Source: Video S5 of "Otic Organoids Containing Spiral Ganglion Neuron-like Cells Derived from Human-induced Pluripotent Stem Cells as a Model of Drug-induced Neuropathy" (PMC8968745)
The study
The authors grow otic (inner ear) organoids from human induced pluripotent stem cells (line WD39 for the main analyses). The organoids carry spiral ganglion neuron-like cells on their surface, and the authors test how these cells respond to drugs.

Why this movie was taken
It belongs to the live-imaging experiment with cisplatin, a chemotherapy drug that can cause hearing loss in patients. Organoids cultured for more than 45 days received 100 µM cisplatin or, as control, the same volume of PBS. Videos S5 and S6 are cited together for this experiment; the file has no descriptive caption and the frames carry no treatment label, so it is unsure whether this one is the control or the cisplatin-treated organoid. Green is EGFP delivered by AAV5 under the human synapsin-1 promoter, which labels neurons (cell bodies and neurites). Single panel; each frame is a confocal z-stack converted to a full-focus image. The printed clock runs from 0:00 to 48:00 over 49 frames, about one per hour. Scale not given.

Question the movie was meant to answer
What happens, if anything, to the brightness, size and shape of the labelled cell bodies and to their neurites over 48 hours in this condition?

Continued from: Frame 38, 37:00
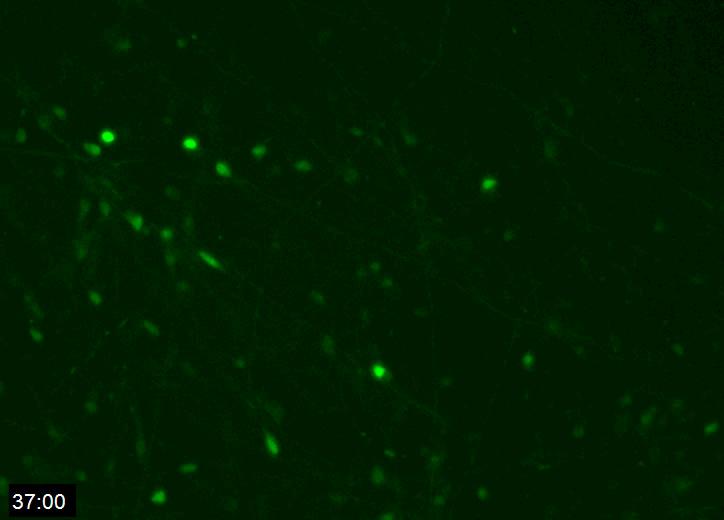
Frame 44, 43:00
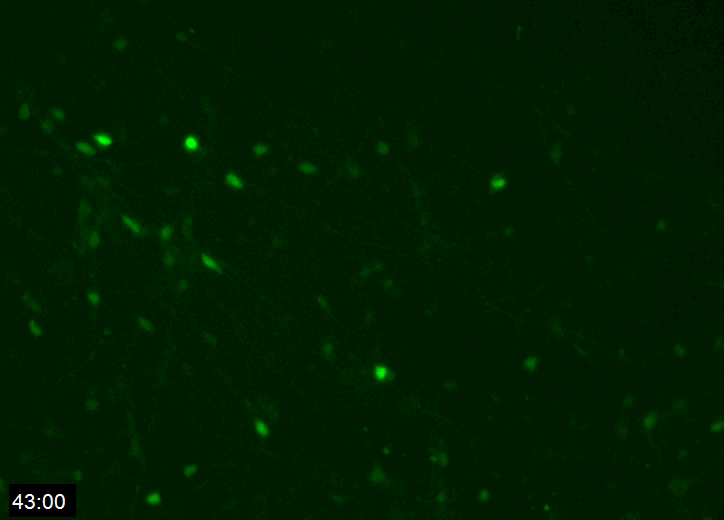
Individual neurons or immature neuron-like cells keep moving their cell bodies while most neighbours stay in place. Near the upper centre, the signal finishes its advance: the rear body fades at 38:00 as the front one brightens, and from 39:00 a single compact soma sits there, more than four soma lengths from where it was at 32:00. In the left cluster, a small soma creeps until 39:00, narrows and moves faster from 40:00 to 42:00, then regains a more oval form at 43:00, nearly two soma lengths away. Both resemble the stepwise advance of migrating neurons, although the motor machinery is not visible. The spindle-shaped neuron draws steadily away from its round neighbour, adding about one soma length, and the dim soma travelling toward the left cluster also advances, mostly late in the interval.

Other cells change shape. The brightest soma of the cluster goes from round to oval by 38:00 and stays so, and a broad neighbour slims by 41:00; neither resembles apoptotic rounding. A tapered soma low in the field drifts and shortens slightly.

Neurites sharpen at 39:00, then fade with the background, so another optical dip is likely but unconfirmed. The dotted trail fades without spreading. Continued motility suggests viability; treatment remains undecided.

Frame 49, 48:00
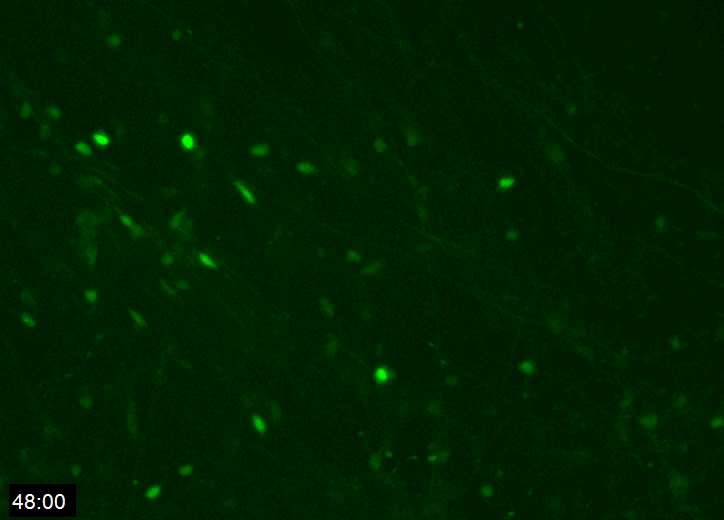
The network reaches forty-eight hours without general breakdown, and individual neurons or immature neuron-like cells are still moving. The dim soma heading toward the left cluster covers roughly four soma lengths, fastest around 45:00 to 46:00, and reaches the cells beside the slender neuron. The spindle-shaped neuron, already drawing away from its round neighbour, creeps until 45:00 and then speeds up, advancing about one soma length by 48:00 while narrowing. This again fits a cell body being drawn along by its cytoskeleton. A third soma tilts and moves against a diffuse neighbour.

The upper-right fibre returns at 46:00, fades at 47:00 and again runs to the edge at 48:00 with the background, so the fading at 43:00 was optical. The descending fibre is only a faint, partial trace even as the background recovers. Small bright spots low in the field, strung between two dim cells, and along one fine central fibre could be varicosities, local beading or cell fragments.

Bright somata persist without general shrinkage or EGFP loss. This favours PBS, but cisplatin-resistant neurons could look the same, so the movie alone cannot identify the treatment.

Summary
Neurons on this otic organoid use the synapsin-1 promoter to make EGFP, which fills their somata and neurites and so reports cell shape and, indirectly, membrane integrity. The bright somata seen at 0:00 persist to 48:00 without general shrinkage. Neurites fade and return repeatedly along the same paths (14:00 to 15:00, 18:00 to 19:00, 21:00 to 22:00, 33:00 to 34:00), with the background, so focus or optical conditions probably explain most of the fading. One fibre behaves differently: the descending fibre brightens selectively from 6:00 to 15:00, then weakens and stays weak, while the upper-right fibre recovers fully each time. It stays a continuous line when it can be seen, so unbundling or a change in depth is more likely than fragmentation.

Against this stable network, individual cells move. One soma leaves the left cluster by 9:00, an upper-central soma advances in steps at 32:00 to 39:00, a dim soma travels toward the left cluster from about 33:00, and the spindle-shaped neuron draws away from its round neighbour from about 35:00, faster after 45:00. One small soma near the lower left appears at 13:00 to 16:00 and fades away at 22:00 to 26:00. The movements suggest working cytoskeletons, so many cells are probably viable.

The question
Labelled somata do not die or lose EGFP en masse: most bright ones have recognisable counterparts at 48:00, with no general rounding. Long fibres survive to the end, apart from the selective weakening of the descending fibre and one small soma that vanished. The companion Video S6 looks very different: its labelled cells are elongated with smooth processes for about the first 20 hours, and by 24:00 to 32:00 most have become small, round, bright bodies along faint, beaded neurites. That is the damage expected of cisplatin: 50 µM for 48 hours lowers survival and increases apoptosis in mouse spiral ganglion neurons (PMC12866767). So S5 is probably the PBS control, although neither file is labelled and one movie per condition cannot measure the effect.

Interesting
1. A small upper-central soma advances more than four soma lengths in about seven hours (32:00 to 39:00): a swelling forms ahead of it, brightens, and the original place empties. Migrating cortical interneurons also form a swelling in the leading process as the cell body advances (PMC7642122). I am fairly confident of the displacement, less that it is one migrating cell. Tracking in the full z-stacks every few minutes, nuclear and doublecortin labels, and myosin II or microtubule inhibitors would test it.

2. A tapered cell becomes two stable bodies at 25:00 to 27:00. Two cells separating is most likely, because a second body rested on the descending fibre at 9:00 to 13:00, was joined to this soma by a strand at 13:00 to 16:00, and was then no longer distinct. Division of a reporter-positive progenitor is possible. A nuclear reporter, EdU and a caspase sensor would separate these.

3. The small lower-left soma rounds up, shrinks and disappears within about ten hours, while a dotted trail below the left cluster (24:00, clearer at 34:00) and small spots low in the field persist. The soma could have died or left the imaged layer; the dots could be varicosities, local beading or debris. My confidence is low. The raw z-stacks, a caspase or membrane-permeability dye, and tubulin and synaptic staining would distinguish them.

